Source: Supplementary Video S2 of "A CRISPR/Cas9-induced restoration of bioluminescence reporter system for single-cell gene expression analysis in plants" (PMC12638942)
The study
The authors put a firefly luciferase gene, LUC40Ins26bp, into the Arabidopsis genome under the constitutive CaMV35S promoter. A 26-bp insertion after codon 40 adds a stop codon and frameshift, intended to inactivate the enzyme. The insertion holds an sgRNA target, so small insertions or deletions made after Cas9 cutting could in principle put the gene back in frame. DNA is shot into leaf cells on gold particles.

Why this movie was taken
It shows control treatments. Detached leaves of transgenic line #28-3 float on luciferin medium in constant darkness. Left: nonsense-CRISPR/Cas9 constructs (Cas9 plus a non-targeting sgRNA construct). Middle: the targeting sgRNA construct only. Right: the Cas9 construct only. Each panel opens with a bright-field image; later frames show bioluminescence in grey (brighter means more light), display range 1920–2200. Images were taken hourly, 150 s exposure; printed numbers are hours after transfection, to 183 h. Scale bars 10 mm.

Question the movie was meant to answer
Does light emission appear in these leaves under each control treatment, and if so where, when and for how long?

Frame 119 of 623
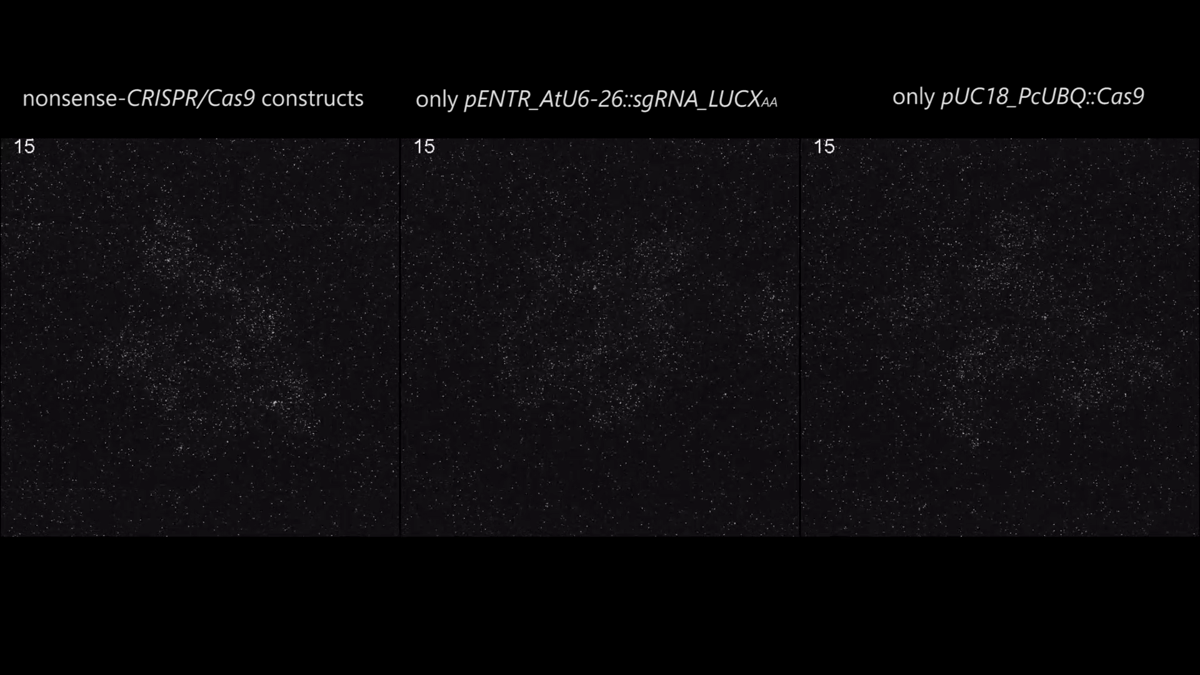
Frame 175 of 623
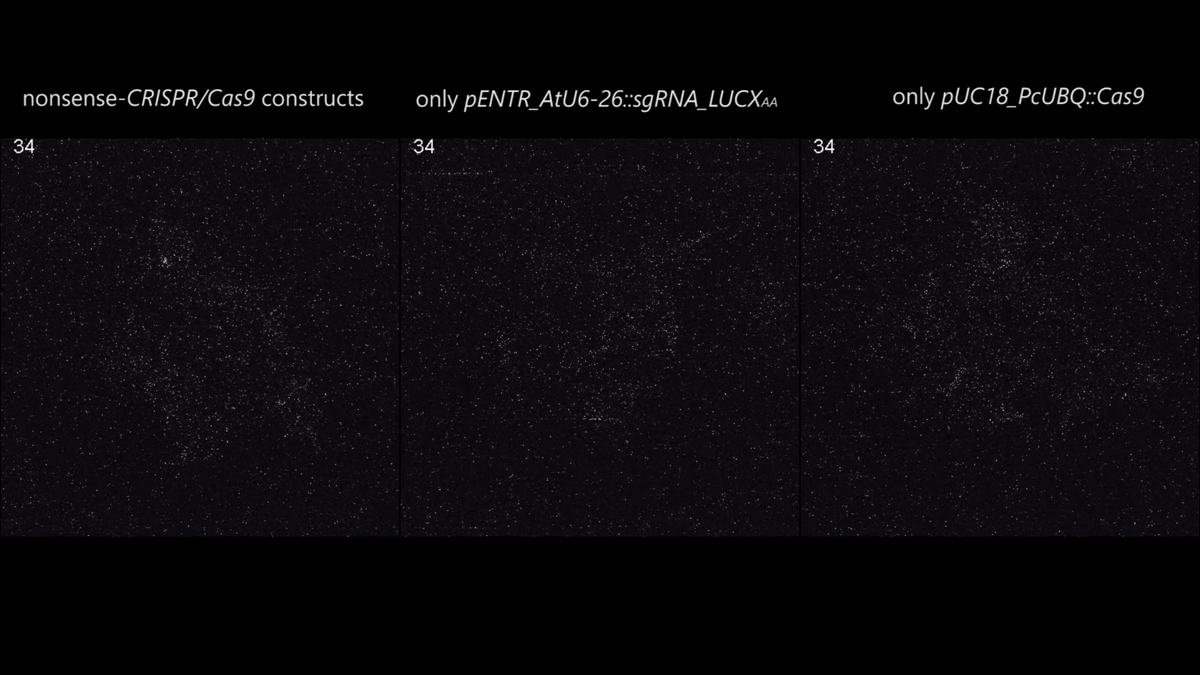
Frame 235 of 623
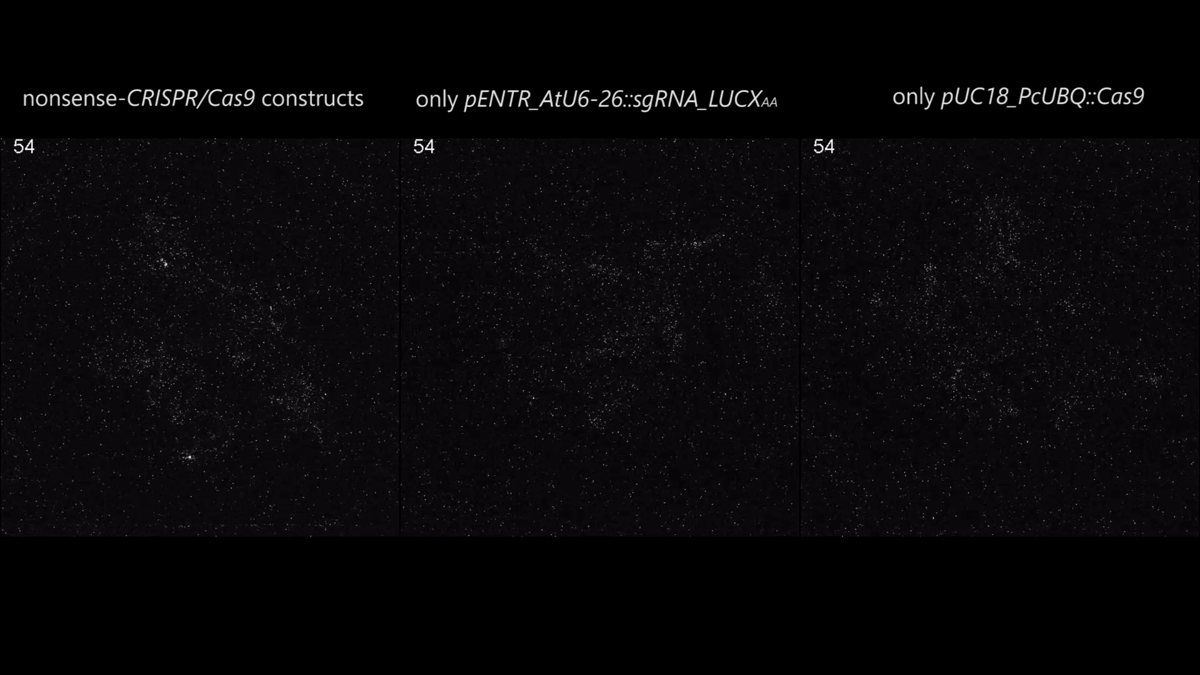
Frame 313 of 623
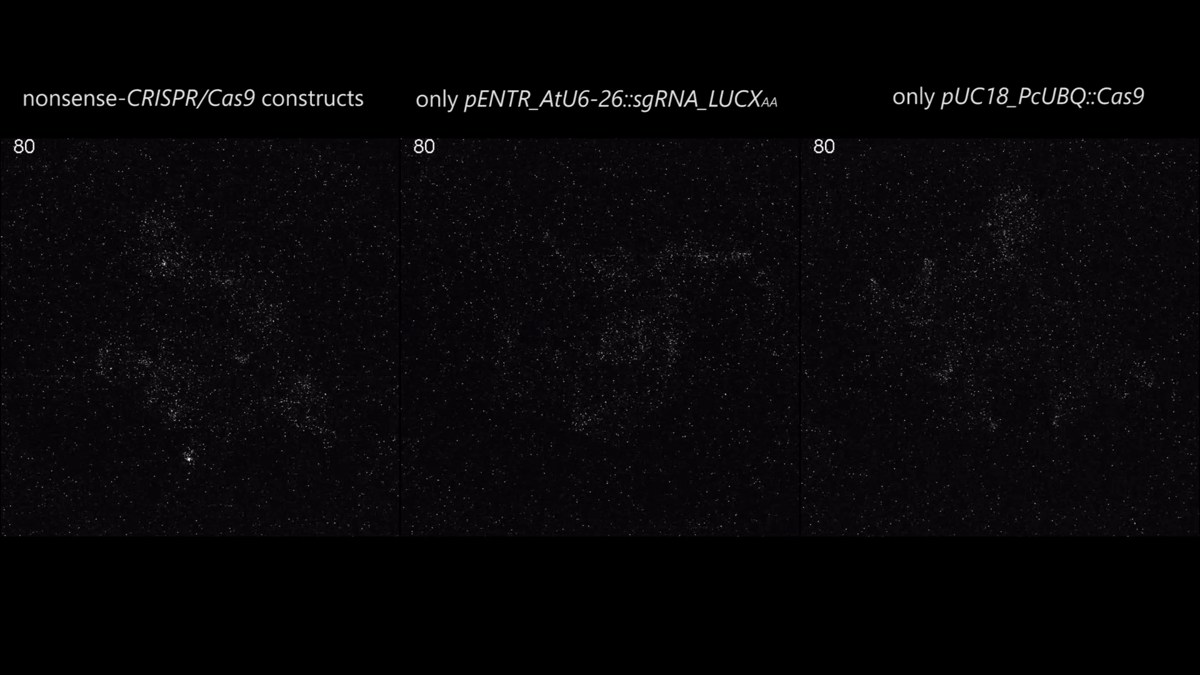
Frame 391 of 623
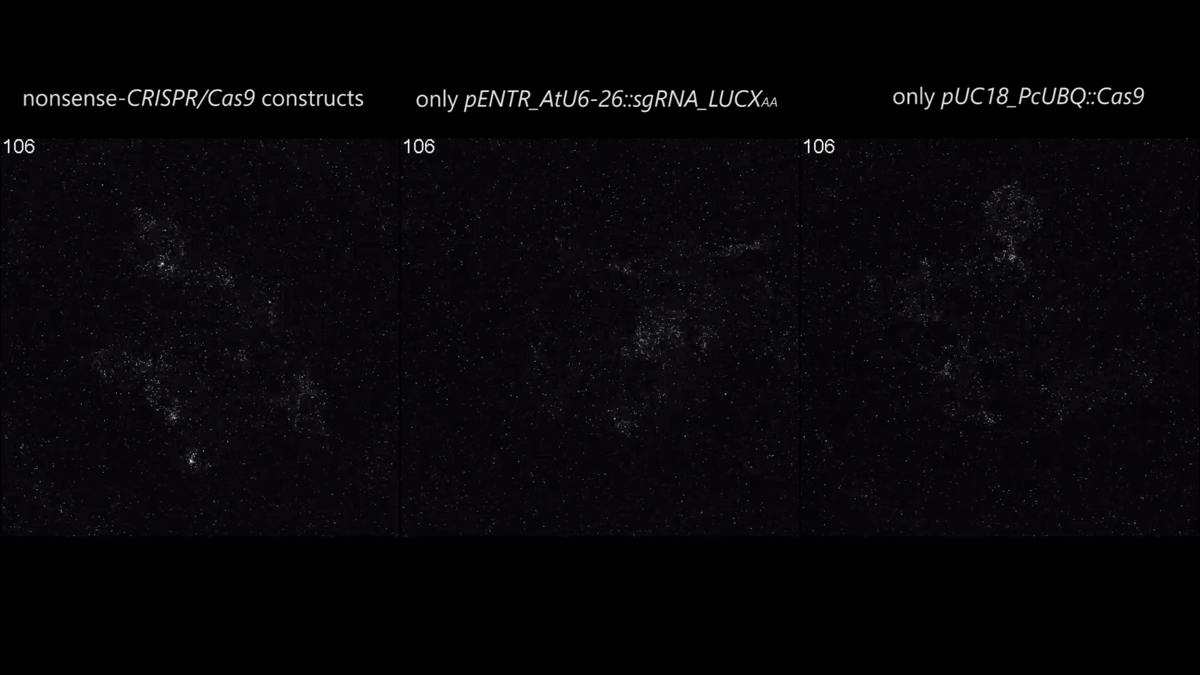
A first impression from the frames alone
A compact blade point shines for about a week without a matching guide. Seen: a compact point appears at about 12 h, strengthens through the first day and a half, and remains in the same blade to 183 h, moving with the leaf when the group turns at 147-150 h. It lies away from the petiole glow that all dishes share. Established: luciferase turns over within hours in leaf cells, so a week of light needs continuing synthesis in living tissue. Inference: the cell may carry a stable frame-restored gene, through spontaneous mutation, off-target or non-specific break repair after bombardment, or stray targeting or intact-luciferase DNA that integrated. If it is real restoration, it sets a background event rate for counting edited cells.

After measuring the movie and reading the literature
Two glowing cells, not one, without matching guide
In one dish of leaves shot with a gene-cutting kit that should not match the broken light gene, the "week-long" glowing point is really two sources half a millimetre apart: one lights at about 12 h and has mostly faded by about 75 h, while the other is seen from about 20 h to 183 h, and nobody has yet tested why.

The cause of this light is untested. The needed tests (sequencing the spot, PCR for stray plasmid, repeat dishes, wild-type leaves, empty gold) cannot be run on a movie, and the evidence is one dish and, for persistence, one cell.

What is seen: leaves carrying a disabled luciferase gene were shot with Cas9 and a guide that should not match. The first reader saw one point in one blade from about 12 h to 183 h. The light is real and moves with the leaf, but it is two sources 0.55 mm apart. A appears at 12-14 h, peaks at 30-46 h and is down to about a fifth by 74 h. B is visible from about 22 h, overtakes A after 50 h, holds a plateau to 142 h, and is found at the matching position until 183 h. After the leaves turn, petiole light rivals B, so late identity rests on position.

Two further blade points occur in this dish: G, lit by 3 h and gone by about 50 h, and E, irregular from 7 h. Guide-only and Cas9-only dishes show 0 strong spots at 20 sampled times; the matching-guide dish shows 18-24 between 20 and 72 h with the same detector.

How do they compare with known classes? In close-up, 0 of 19 matching-guide spots fell below 20% of peak by 96 h, against 138 of 181 intact-luciferase tracks. B therefore resembles a restored cell and G a transient one. But 43 of 181 intact-luciferase tracks also persisted to 96 h, late first appearance does not separate the classes (5 of 19 and 29 of 181), and 4 of 19 restored spots dimmed to 26-31%, so A could be either. The intact-luciferase dish has no comparable spot after 156 h, at a shorter exposure.

Inference: stray DNA in the shot is the simplest account (about 55%). G is too early for editing, A and B are closer than chance (2.1%, chosen after the fact), and the nonsense guide vector is the parent of the matching-guide plasmid. Restoration without a matching guide is possible (about 13-15%), though guide-free Cas9 changed 0 of 10 rice events and the Cas9-only dish here is dark.

The paper already reports "few" nonsense spots. It does not time or plot them; its remark that background spots dampen quickly concerns duckweed. What is left as new is small: two time courses instead of one, and one background source lasting about 160 h.

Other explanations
1. Restoration without a matching guide (Cas9 plus empty guide, or repair of bombardment damage), about 15%. For: B's persistence and brightness; only this control got both plasmids. Against: Cas9-only dish has 0 strong spots; in rice, 0 of 10 guide-free Cas9 events and 0 of 18 vector events had changes at the tested site (PMC6934568); the duckweed nonsense control had no spots. Untested: sequence.
2. Transcription or translation error or stress light from the unrepaired transgene (the authors' idea for background), about 15%. May explain E. Against for B: a compact source steady for about 120 h. Untested: wild-type leaves.
3. Spontaneous reversion before the shot, about 3%: A and B are not seen in the first hours, though luciferin is present; high early background limits this.
4. Wound, petiole or vein glow, about 4% for A and B (distal blade, compact); it explains C and general petiole light, and possibly D and late E.
5. Camera or codec artefact, about 1%: co-movement with the leaf.
6. Anything else, about 7%.
A's fading is not whole-leaf death or luciferin loss, since B stays bright beside it (inference).

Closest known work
PMC12638942 (source, opened) is the nearest: same dish, already reports "few" nonsense spots. Left as new: the apparent single point is two, with different time courses, and one (1 of 4 blade points) lasts about 160 h.
PMC4549908 (opened, passages): Arabidopsis mutated-GUS detector lines show reversion spots, including frameshift reversion, at low frequency (0.03-0.5 events per plant in the example given). Same: background restoration of a broken reporter. Differs: stained endpoint, no bombardment, Cas9 or time course.
PMC6934568 (opened, passages): biolistic CRISPR in rice put stray DNA at cut sites in over 14% of events; guide-free Cas9 or vector alone gave no changes there. Same: unintended effects of bombarded DNA. Differs: no light reporter, regenerated plants.
PMC10031922 (not opened, search listing only): GUS reversion lines.
Seven usable title-and-abstract searches showed no report of week-long restored-like cells under a non-targeting guide; this is a limited search of open papers.

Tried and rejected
Hot pixel: rejected, both points move with the leaf. Single continuous point: rejected by zoomed bins and two-source fit. Petiole glow for A and B: rejected by distal position. Automatic lifetimes in Video S1 fragmented because leaves shift; durations discarded. The close-up Video S3 was used instead; its LUC+ tracks are still rough, its two panels use different display ranges, exposures and detection cuts (26.7 and 6.0), and it ends at 96 h, so it cannot test fate to 183 h. My earlier argument that B's late onset marks it as restored did not survive a check and is dropped. Videos S4 and S5 hold matching-guide leaves only, with no nonsense control. Times are interpolated from frame number, about 1 h accuracy.

